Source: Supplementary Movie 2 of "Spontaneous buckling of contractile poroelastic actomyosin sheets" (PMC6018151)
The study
The authors work without cells. They mix purified actin monomers (5 µM), the actin cross-linker fascin (280 nM) and preformed clusters of the motor myosin II (16.7 nM) in a medium with an ATP regenerating system. A drop of the mixture is sealed in a thin chamber with polymer-coated glass that prevents sticking, and they study how the mixture's organisation and shape change over time.

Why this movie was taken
It is part of the basic description of the system, recording motors and actin simultaneously in one sample. Fluorescence microscopy, top view. Left panel: myosin II clusters (Alexa-Fluor 568). Right panel: actin (Alexa-Fluor 488). Both are shown in grey and cover the same field. Printed clock from about 32 s to 4 min 57 s, 344 frames, on average about 0.8 s apart; imaging began within 1-2 min of mixing, so the clock may not start at mixing. Scale bar 150 µm.

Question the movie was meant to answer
How are actin and the myosin clusters distributed over time, and how do the movements of the two compare?

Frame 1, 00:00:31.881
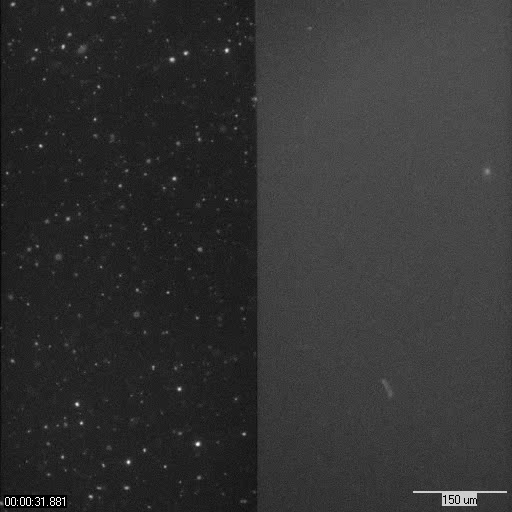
This is a minimal contractile system: actin supplies the filaments, fascin bundles them, and myosin II clusters supply the force. In ATP, monomers nucleate and elongate into polar filaments, which fascin packs into stiff, parallel bundles. Each myosin cluster carries many heads, so it can hold several filaments at once, walk toward their barbed ends and slide them against one another. It also acts as a cross-linker, and the regenerating system keeps ATP available for it. In other reconstituted networks, motor force contracts the material only once filaments are connected well enough to transmit tension. With both proteins labelled, the experiment can ask when motors become coupled to actin and whether the two then move together.

At this point the motors are already assembled but the actin has no visible architecture. Myosin appears as discrete puncta scattered throughout the field, their varied brightness probably reflecting differences in cluster size and depth. Actin is nearly uniform, even in the close-up, with no bundles or mesh. That fits monomers, but short or thin filaments below the resolution would look the same, so polymerization may have begun. The isolated actin-bright rod and spot are probably pre-existing aggregates. A single frame cannot show whether the clusters are diffusing freely or already bound.

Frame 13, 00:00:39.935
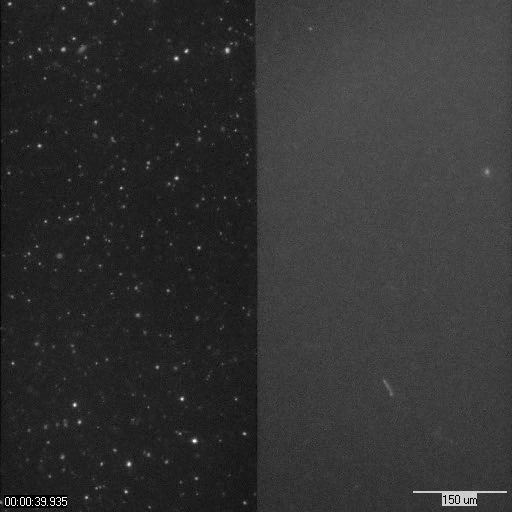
Most myosin clusters still wander like freely suspended particles, but a few are probably already pulling on actin too fine to resolve. Typical clusters shift 3-4 µm in 8 s with no persistent direction, about what thermal motion gives particles near a micrometre in size. In the lower field, two bright clusters instead converge, their separation falling from about 92 to 70 µm as one covers roughly 15 µm in 8 s. A bright pair near the top also closes in slightly.

So steady a run is hard to explain by Brownian motion, and the clusters as a whole do not drift. Local contraction fits better: heads on different clusters could slide shared filaments, drawing the motors together. Non-uniform flow in the chamber remains possible.

Actin is still nearly uniform, with no clear bundles or mesh, but a faint patch has appeared beside the brightest lower motor, and on average actin signal at the motors has begun to rise. That weakens the idea that actin is purely monomeric and suggests filaments are starting to gather where motors are. The pre-existing rod hardly moves and merely sharpens, probably by tilting or shifting into focus.

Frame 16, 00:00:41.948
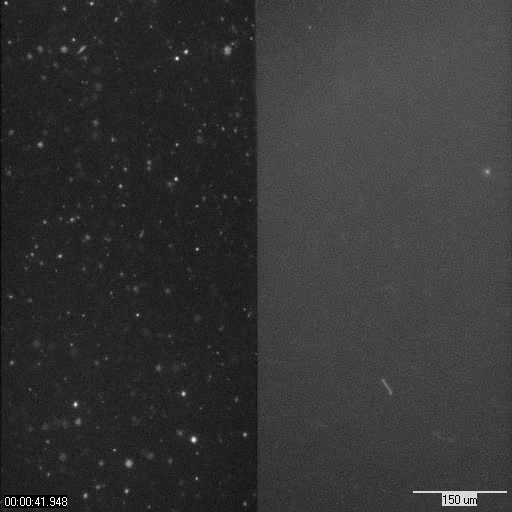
The motors still move individually, and actin is only beginning to collect around them. One bright cluster in the lower field, which had been running toward its bright neighbour, has reversed and backed off by about 9 µm in 2 s, so their separation widens from about 70 to 76 µm. Most others shift by only 1-3 µm in differing directions, with no common drift. An abrupt turn of one cluster is not what a steady current would give. A slipping attachment that lets strained filaments recoil, or a competing pull from another side, would fit, but filaments here are too fine to show which.

Many clusters appear to swell, but this is a focus change rather than aggregation: some blur while a few others, including a rod-shaped one, sharpen. The motors therefore occupy different depths, as expected if they are suspended through the chamber.

Actin has no resolvable bundles, yet averaged over all clusters its signal at the motors is clearly above that at 0:32, and the faint patch beside the brightest lower motor persists. Since the myosin signal there has not grown, this is probably actin gathering at motors, the first hint of coupling.

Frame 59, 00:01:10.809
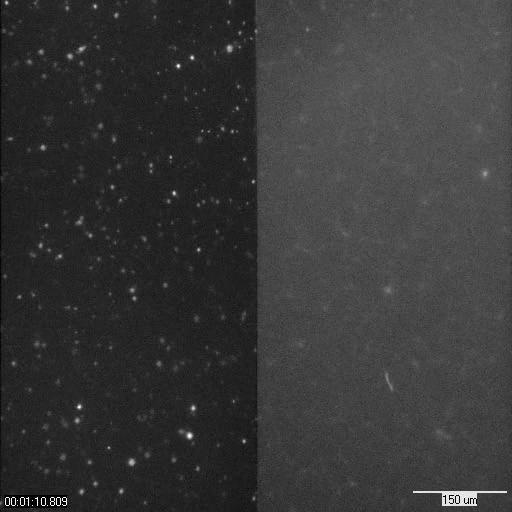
Actin is now polymerizing into structures large enough to see, and the myosin clusters appear to be gathering it. Faint foci and short streaks have emerged from the previously even background, many of them where motors lie, including a mid-field focus that was already faint by about 0:50 and brightens steadily, and a patch beside the brightest lower cluster. The weak enrichment at motors has thus become clear motor-actin coupling.

Motion supports it. The two motors at the mid-field focus close from about 42 to 14 µm, and the lower bright pair, after its brief reversal, closes from about 75 to 46 µm over 20 s and then stalls near 44. So sustained an approach favours local contraction: motors are probably sliding shared, fascin-bundled filaments. The stall may reflect resistance from surrounding network.

Contraction remains patchy and reversible. The bright upper pair first closes from about 18 to under 10 µm by about 0:52, then separates to 27 µm, as if neighbouring patches pull against each other, though residual flow could contribute. The actin rod turns and bends. A myosin cluster sits at its lower tip and moves with it, so a motor may be pulling on it, or the forming network may be straining it.

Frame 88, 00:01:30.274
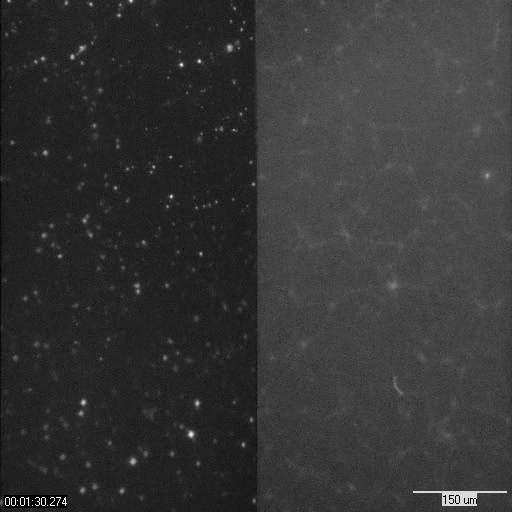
Actin filaments and bundles are joining into a sparse mesh, and myosin clusters sit at some of its nodes. Streaks that were isolated now extend into faint branching threads. The mid-field focus has become star-shaped, with thin arms radiating from its motor pair, as expected if motors draw filaments inward while fascin holds them in bundles.

Coupling is now clearer: that actin focus and its motors move together, about 11 µm in 19 s, while the motors close only from about 14 to 10 µm. Several motors below the middle of the field move up toward it and several above move down, hinting that tension is spreading through a connected network, though flow could still contribute. The lower bright pair has reopened from about 44 to 50 µm, its upper member moving with the mid-field material, which suggests competing pulls rather than a simple stall. The rod is displaced and bends further with its myosin cluster still at the lower tip, pulled there or carried by the surrounding mesh. Contraction remains local, with most motors still dispersed.

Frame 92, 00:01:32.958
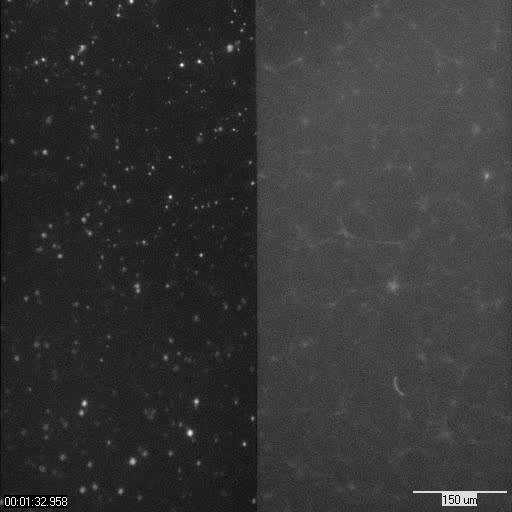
The network barely changed in these 2.7 s: actin keeps its sparse mesh, and contraction makes no clear advance. The mid-field actin focus and its motor pair hold position. The lower bright pair stays about 50 µm apart, although both members shift up by 2-3 µm. Most other motors move only 1-3 µm, in differing directions, too little to separate pulling from residual flow.

One branched actin thread is now clearest. Myosin clusters sit at its branch point and near its far end, almost 90 µm away, which is what a fascin bundle able to carry force between motors would look like. Those clusters do not approach each other, so the thread may be slack, balanced by opposing pulls, or shortening too slowly to detect. Its sharper outline cannot be read as growth, because focus shifted and recovered during the interval. The rod keeps its bend, its position and the motor at its tip, so whatever displaced it earlier acts slowly or has paused.

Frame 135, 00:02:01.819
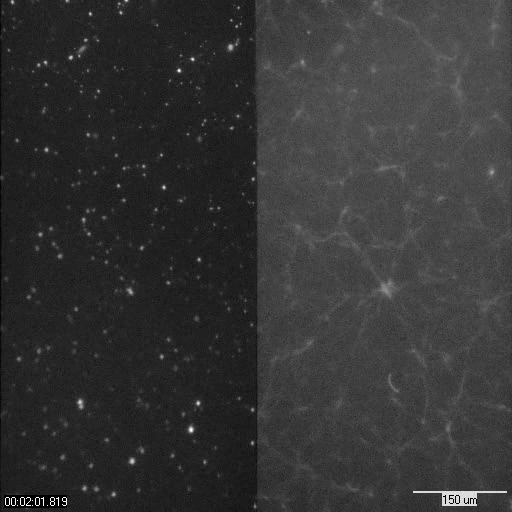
Actin has gone from a sparse mesh to a connected network of asters and long bundles, most likely through continuing polymerization and fascin bundling. The mid-field focus sent out visible arms within the first 10-15 s; they then brightened and now reach well over 100 µm. Myosin clusters sit at its core and in a file along the arm to the neighbouring branch point. Motors walking to barbed ends could gather those ends at the core, but polarity is not visible here.

Motors and actin now move together: the focus and its motor pair shift about 10 µm as a unit. Above them, a short actin bundle shifts similarly with its attached motors, whose file shortens from about 41 to 32 µm. The lower bright pair, now linked by a visible bundle, closes from about 50 to 42 µm, which favours pulling over flow.

Contraction is still local. The branch-point motors hardly move, perhaps held by opposing bundles, and most clusters remain dispersed.

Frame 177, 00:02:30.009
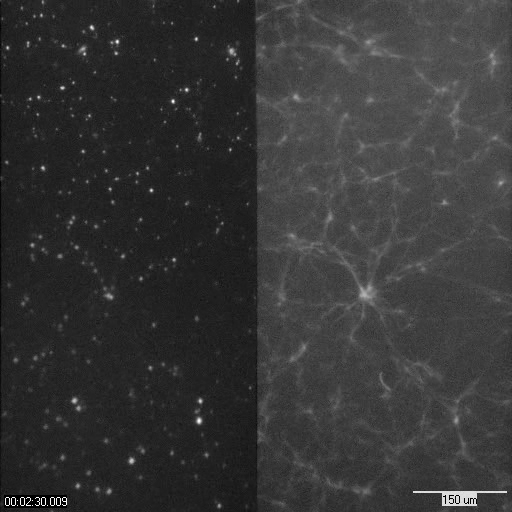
The actin is now connected enough for myosin to contract it across much of the field, rather than in separate patches. The change comes partway through: the upper network hardly moves until about 2:13, then descends ever faster, near 2 µm/s by 2:17, 4-5 by 2:24 and about 8 at the end. Bundles brighten and interlink meanwhile, and motor-decorated actin strands fan out from the mid-field aster, probably as growing filaments are bundled by fascin and aligned under tension. A steep rise in motion as bundles link up is what a network crossing a connectivity threshold would show.

Myosin and actin travel together: the aster core and its motors shift sideways by the same 33 µm, barely moving for about 8 s and then keeping 1-2 µm/s. Near the top, a bright motor pair descends about 50 µm while staying 28 µm apart, and nearby actin foci descend similarly. Motors nearer mid-field descend less, and many near the bottom scarcely move. The network is therefore shortening along one axis, with no sideways shortening yet. Shared contraction fits better than uniform drift, although nonuniform flow could contribute.

The lower linked pair also shortens, from about 43 to 31 µm, so local pulling continues within the larger movement. Motors mostly remain distributed along the network, not collected at one core.

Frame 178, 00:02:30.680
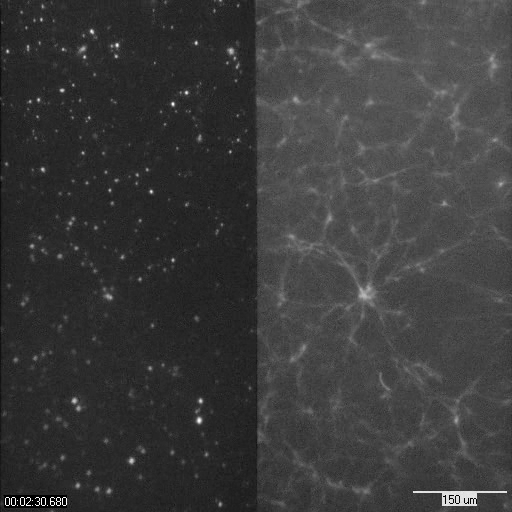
The network keeps contracting toward the mid-field aster, and its upper part continues the acceleration of the previous 15 s. In 0.7 s, motors near the top descend about 5-6 µm, those a little lower about 3-4 µm, and those halfway to the aster about 2-3 µm. The aster and most motors below it barely shift. Actin foci descend with nearby motors, so myosin appears to ride on the filaments it pulls rather than travel along them over this interval.

This gradient is expected if many motors shorten many linked segments: each adds a little sliding, so distant material is reeled in fastest, here near 8 µm/s. It amounts to about 1.6% shortening per second along the direction of descent and none across it. Because speed climbed gradually rather than in one jump, better connectivity explains it more easily than a surge of flow.

The quiet lower network may be less connected, held by opposing pulls, or not yet reached: in another gel of the same study, inward motion is strongest first at the boundary while the middle is still quiet. Bundle architecture is otherwise unchanged.

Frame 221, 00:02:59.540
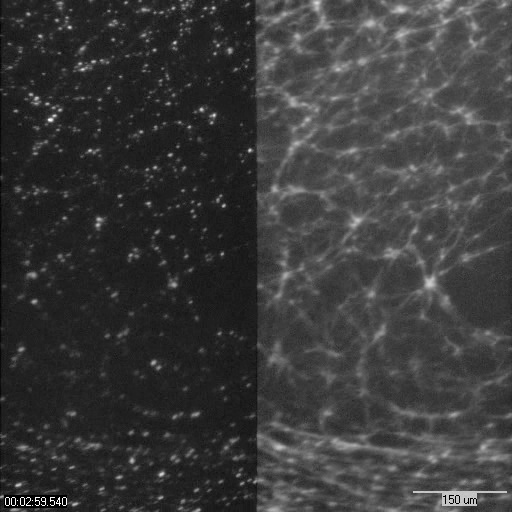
The actin network is now contracting as a large connected sheet, and its myosin clusters are carried in with it. New material enters from above, from the left and, in the last 15 s, from below, so dense mesh and motors now fill regions that were sparse. This crowding comes mainly from inflow, though polymerization and bundling probably add to it.

Contraction has also changed character: at 2:30 the network shortened along one axis only, but sideways shortening now joins in and reaches about 2% per second. Both axes together shrink the sheet's area by about 3.4% per second, more than double the rate at 2:30.

The aster first sinks about 30 µm, then reverses, rising about 45 µm and moving right about 100 µm, mostly in the last 7 s at up to roughly 16 µm/s. It is therefore a passenger rather than the contraction centre I took it for, and that centre probably lies beyond the field.

Actin nodes keep their motors throughout: one entering from the left travels about 130 µm with its cluster. The formerly quiet lower network is now swept upward, followed by bundles lying across the direction of advance, probably compacted and aligned by contraction. Motion blur exaggerates their streaks. Bulk flow may contribute to the sideways shift, but would not by itself explain the convergence.

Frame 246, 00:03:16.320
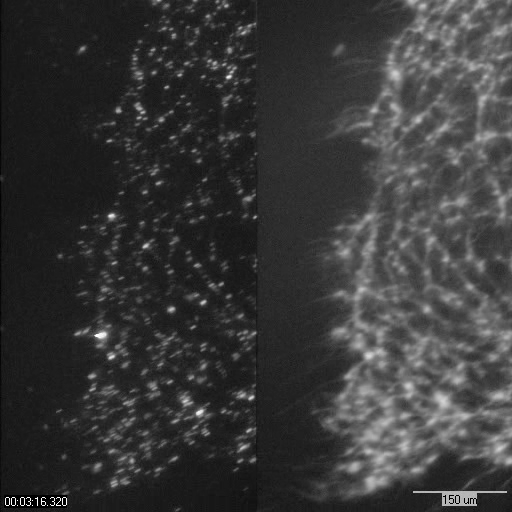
The actomyosin sheet is now contracting as one piece, and its outer boundary has retracted into view. The edge appears at the upper left at about 3:06, then on the lower side at about 3:12, closing toward a centre beyond the right side, where the aster has already gone.

Nearby motors show true shortening: near the top, the edge moves at about 20 µm/s while a motor pair inside moves at about 17. Below, edge and inner clusters move at roughly 29 and 26 µm/s. Farther material travels faster, as expected when many small contractions add up in series. Speeds in the field keep climbing, yet the sheet's area shrinks at a steady 3.4% per second, so the motors are not contracting harder: the material coming past simply lies farther from the centre. Bulk flow alone fits poorly, since an isolated actin-myosin clump stays nearly still as the edge leaves it, unless it is stuck to the glass.

Actin brightens as its mesh tightens, probably while fluid is squeezed out. Motors remain spread through the sheet and leave the cleared zone almost completely. A faint actin haze persists there but fades away from the edge, so glow from the gel probably adds to any monomers or short filaments left behind. Thin threads trail from the edge, perhaps broken or drag-aligned bundles.

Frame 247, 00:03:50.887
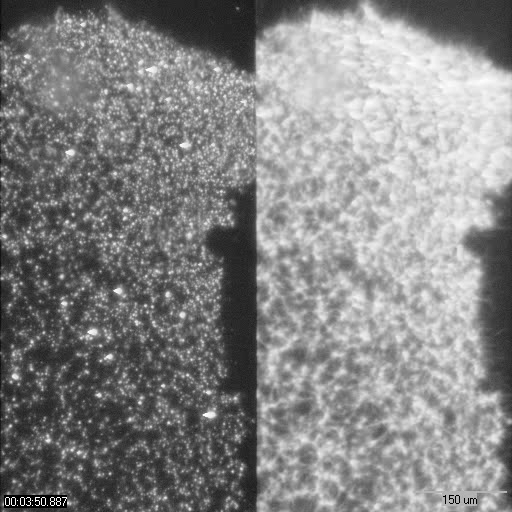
Myosin has compacted the actin sheet into a much denser gel during some 35 s that were not recorded. The boundary in view now lies on the opposite side, so the field was probably moved to follow the sheet, and individual motors or bundles cannot be matched with the previous frame. The empty fluid is brighter too, so exposure was probably raised and brightness cannot be compared with before.

The sheet's texture still shows the change. Typical actin pores that were about 20 µm wide are now about 13 µm in the looser part and about 10 µm near the upper right margin. Motors are crowded as well, densest where actin is densest, as expected if both proteins are carried inward together. They remain dispersed puncta instead of merging at one core, and the fluid outside holds almost none.

Compaction is uneven: the upper right rim is tighter than the interior and lower margin. Probably solvent is squeezed out most easily at the free edge, letting actin collapse there first, though extra thickness would also brighten it. The edge notches suggest uneven pulling or small tears. The blurred upper patch may be material out of the focal plane, but one frame cannot establish bending.

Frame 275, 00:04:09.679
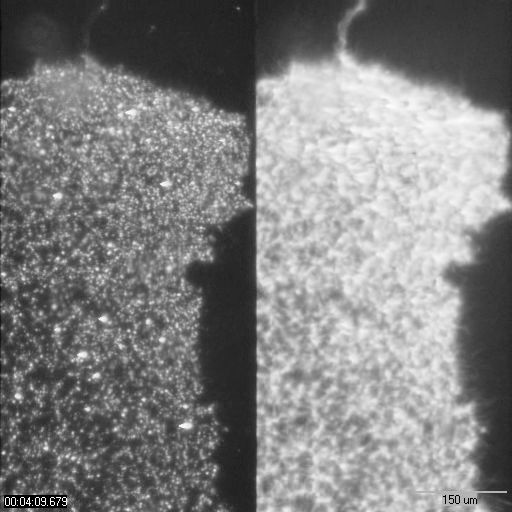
The actomyosin gel is still contracting, but more slowly than the 20-29 µm/s measured earlier at another edge. Its upper margin retreats at about 4 µm/s, slowing slightly, while bright clusters low in the gel move at roughly 2 µm/s, all converging toward the lower left.

Pairs of motors show where shortening occurs: those in the looser lower gel draw together by about 13%, those in the dense upper part by only 4-6%. The compacted rim therefore moves largely as a block, probably because crowded, fascin-bundled actin resists further compression, while the open mesh still has fluid to lose. Actin pores there shrink and motors crowd together.

Edge notches and motors travel together, so myosin remains embedded in the actin. A thick actin strand carrying little myosin trails from the upper margin; its curve suggests slack, so it probably bears little tension.

The blurred upper patch stays put as the gel slides past, so it is probably not gel material bending out of focus.

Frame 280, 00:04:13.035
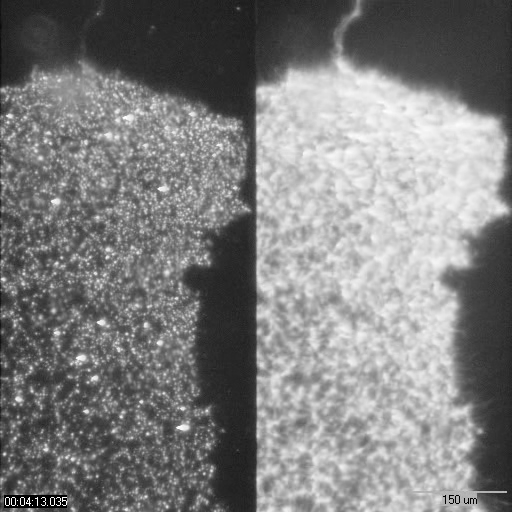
The actomyosin gel keeps contracting toward its lower left at a slightly reduced pace, with no visible break or rearrangement. The upper margin retreats by about 9-10 µm in 3.4 s, near 3 µm/s against about 4 µm/s before. Bright myosin clusters just inside it keep pace, while those low in the gel move only about 2-5 µm. Material farther from the convergence region still travels fastest, so shortening remains spread through the network.

Clusters in the dense upper part approach each other by under 1%, those lower down by perhaps 1-2%. These differences are near measurement error, but fit a crowded rim carried largely as a block. The slowing is probably rising resistance from compressed, fascin-bundled actin, with less open mesh left to close.

Margin notches and their motors move together, so myosin remains embedded in actin. The trailing actin strand is drawn in at its base while keeping its curve, which supports it bearing little tension.

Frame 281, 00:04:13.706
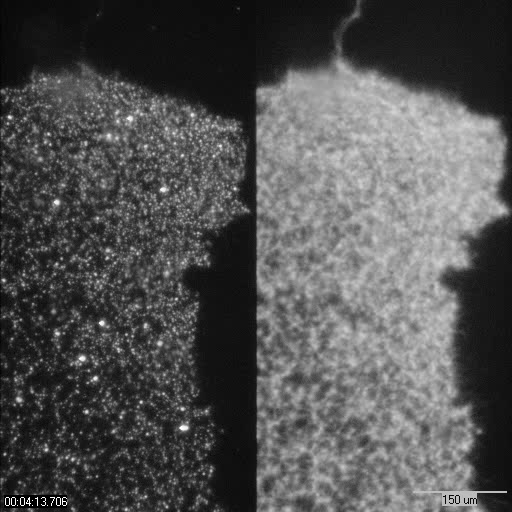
The actomyosin gel did not measurably reorganise in these 0.7 s. The margin notches, the trailing actin strand and the recognisable myosin clusters keep their arrangement, and the clusters shift by only about 1-2 µm. That is compatible with the slow contraction already under way, but too close to measurement error to give a new speed.

Neither actin nor myosin has been lost: both signals and the empty fluid dim together at once, so this is a change in exposure or illumination, and brightness cannot be compared across it as protein density.

The dimmer image shows that actin in the compacted upper right rim has a fine, mottled mesh, still denser than the open network at lower left. The rim may therefore still hold fluid that myosin could squeeze out, even though it has been moving nearly as a block.

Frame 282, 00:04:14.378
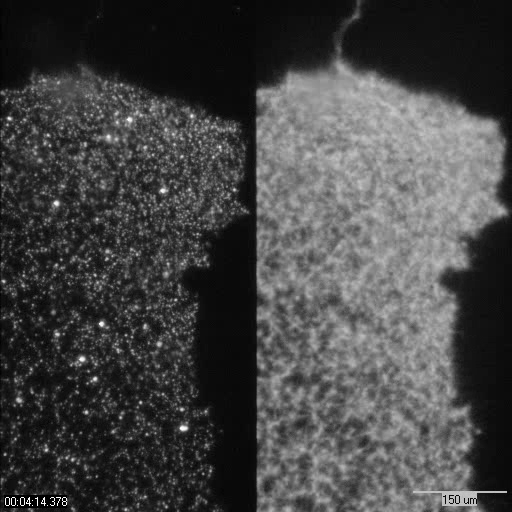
The actomyosin gel shows no measurable reorganisation over these 0.7 s. Recognisable myosin clusters in the upper part shift by roughly 2 µm toward the lower left and those low in the gel by about 1 µm. That is the same direction and gradient as the slow contraction already under way, but each shift is too close to measurement error to show whether the motors are slowing.

Motors and the actin around them keep their arrangement: margin notches, the small tag on the lower edge and the open pores of the lower mesh can all be matched one to one. No bundle visibly breaks and no tear widens, so the connected network is still carrying its load. The trailing actin strand keeps its curve, again suggesting little tension.

Both proteins and the empty fluid dim slightly further together, so the fainter signal still reflects illumination or exposure rather than filament disassembly or motor release.

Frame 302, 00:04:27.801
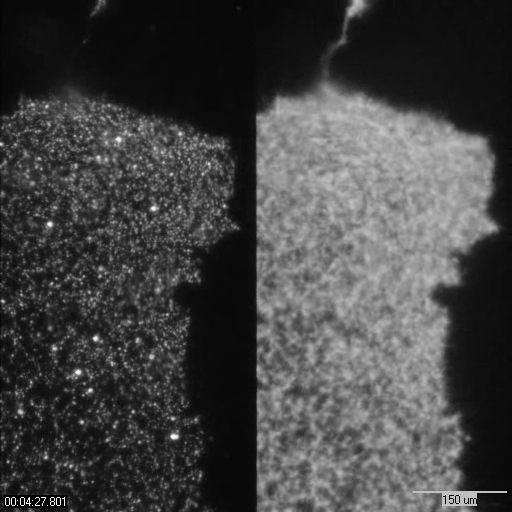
Myosin continues to shorten the connected actin gel, at a reduced rate but without stopping. The upper margin retreats steadily toward the lower left by about 40 µm in 13.4 s, again near 3 µm/s. Bright motor clusters just inside it travel about 33-36 µm and those low in the gel only about 20 µm.

The looser lower gel shortens by about 6%, or 0.45% per second against roughly 0.7% before 4:09. The compacted upper part shortens by about 2%, so it still yields, at roughly a third of that rate, and is not a rigid block. Actin pores narrow slightly and motors keep their places in the mesh. Rising resistance from crowded bundles probably explains the slowing, although weakening motor activity is possible.

The trailing strand follows its base inward, bringing a thicker actin clump that carries myosin into view. Being towed would require at least enough tension to overcome fluid drag, so my picture of the strand as slack was too simple. Fluid is an unlikely carrier: in another gel of the same study, beads just outside stay put or drift slightly outward as the edge retracts.

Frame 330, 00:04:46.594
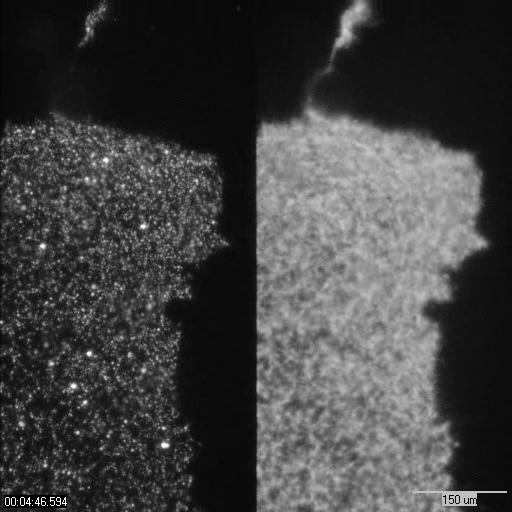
Myosin keeps shortening the whole connected gel, but the contraction is running down. The upper margin retreats about 45 µm in 18.8 s, near 2.4 µm/s against 3 before, and bright motors beneath it appear to move more in the first half than the second. Motors low in the gel cover only about 20-26 µm, so the strain is still spread through the network.

The looser lower gel shortens by about 6-7%, or 0.35% per second against 0.45 before. The compacted part closes by about 2.5%, so its dense actin goes on yielding, more slowly. Mid-gel pores narrow, and notches and motors keep their arrangement, so slowing comes without visible tearing. Resistance from crowded bundles probably explains it; motor or ATP decline remains possible.

The trailing clump, now seen studded with myosin, moves in slightly faster than its tether's base: the tether shortens from about 126 to 120 µm. It is probably a peripheral network fragment still mechanically attached.

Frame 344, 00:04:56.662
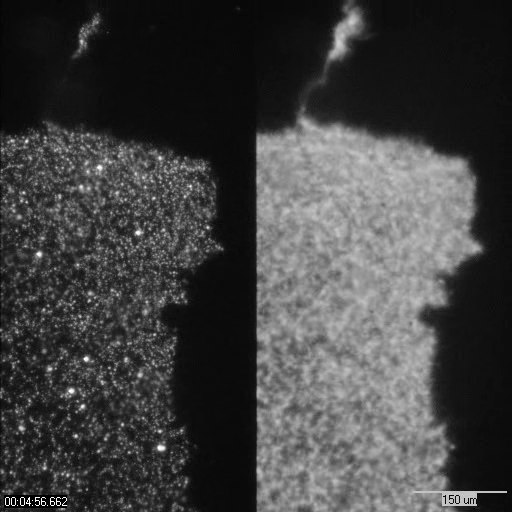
The gel is still contracting as the recording nears its end, but its motors now shorten it more slowly. The upper margin moves in about 18 µm in 10 s, near 1.8 µm/s against 2.4 before. Bright myosin clusters beneath it cover 13-15 µm and those low in the gel 6-10 µm, so shortening is still distributed through the network.

The looser lower gel shortens by about 2.5%, or 0.25% per second against 0.35 before. The upper part closes by about 1%, little changed in rate, so the two regions are becoming more alike. That is what rising resistance would produce as open mesh fills, although declining motor activity remains possible.

Motors hold their places among the actin pores and margin notches, so the two proteins still move as one material. The tethered clump travels about 20-24 µm, more than its base, and the tether shortens from about 120 to 114 µm. A passive tow line would keep its length or stretch, so motors in the clump or along the strand may be shortening it, though tilting out of the focal plane would look similar.

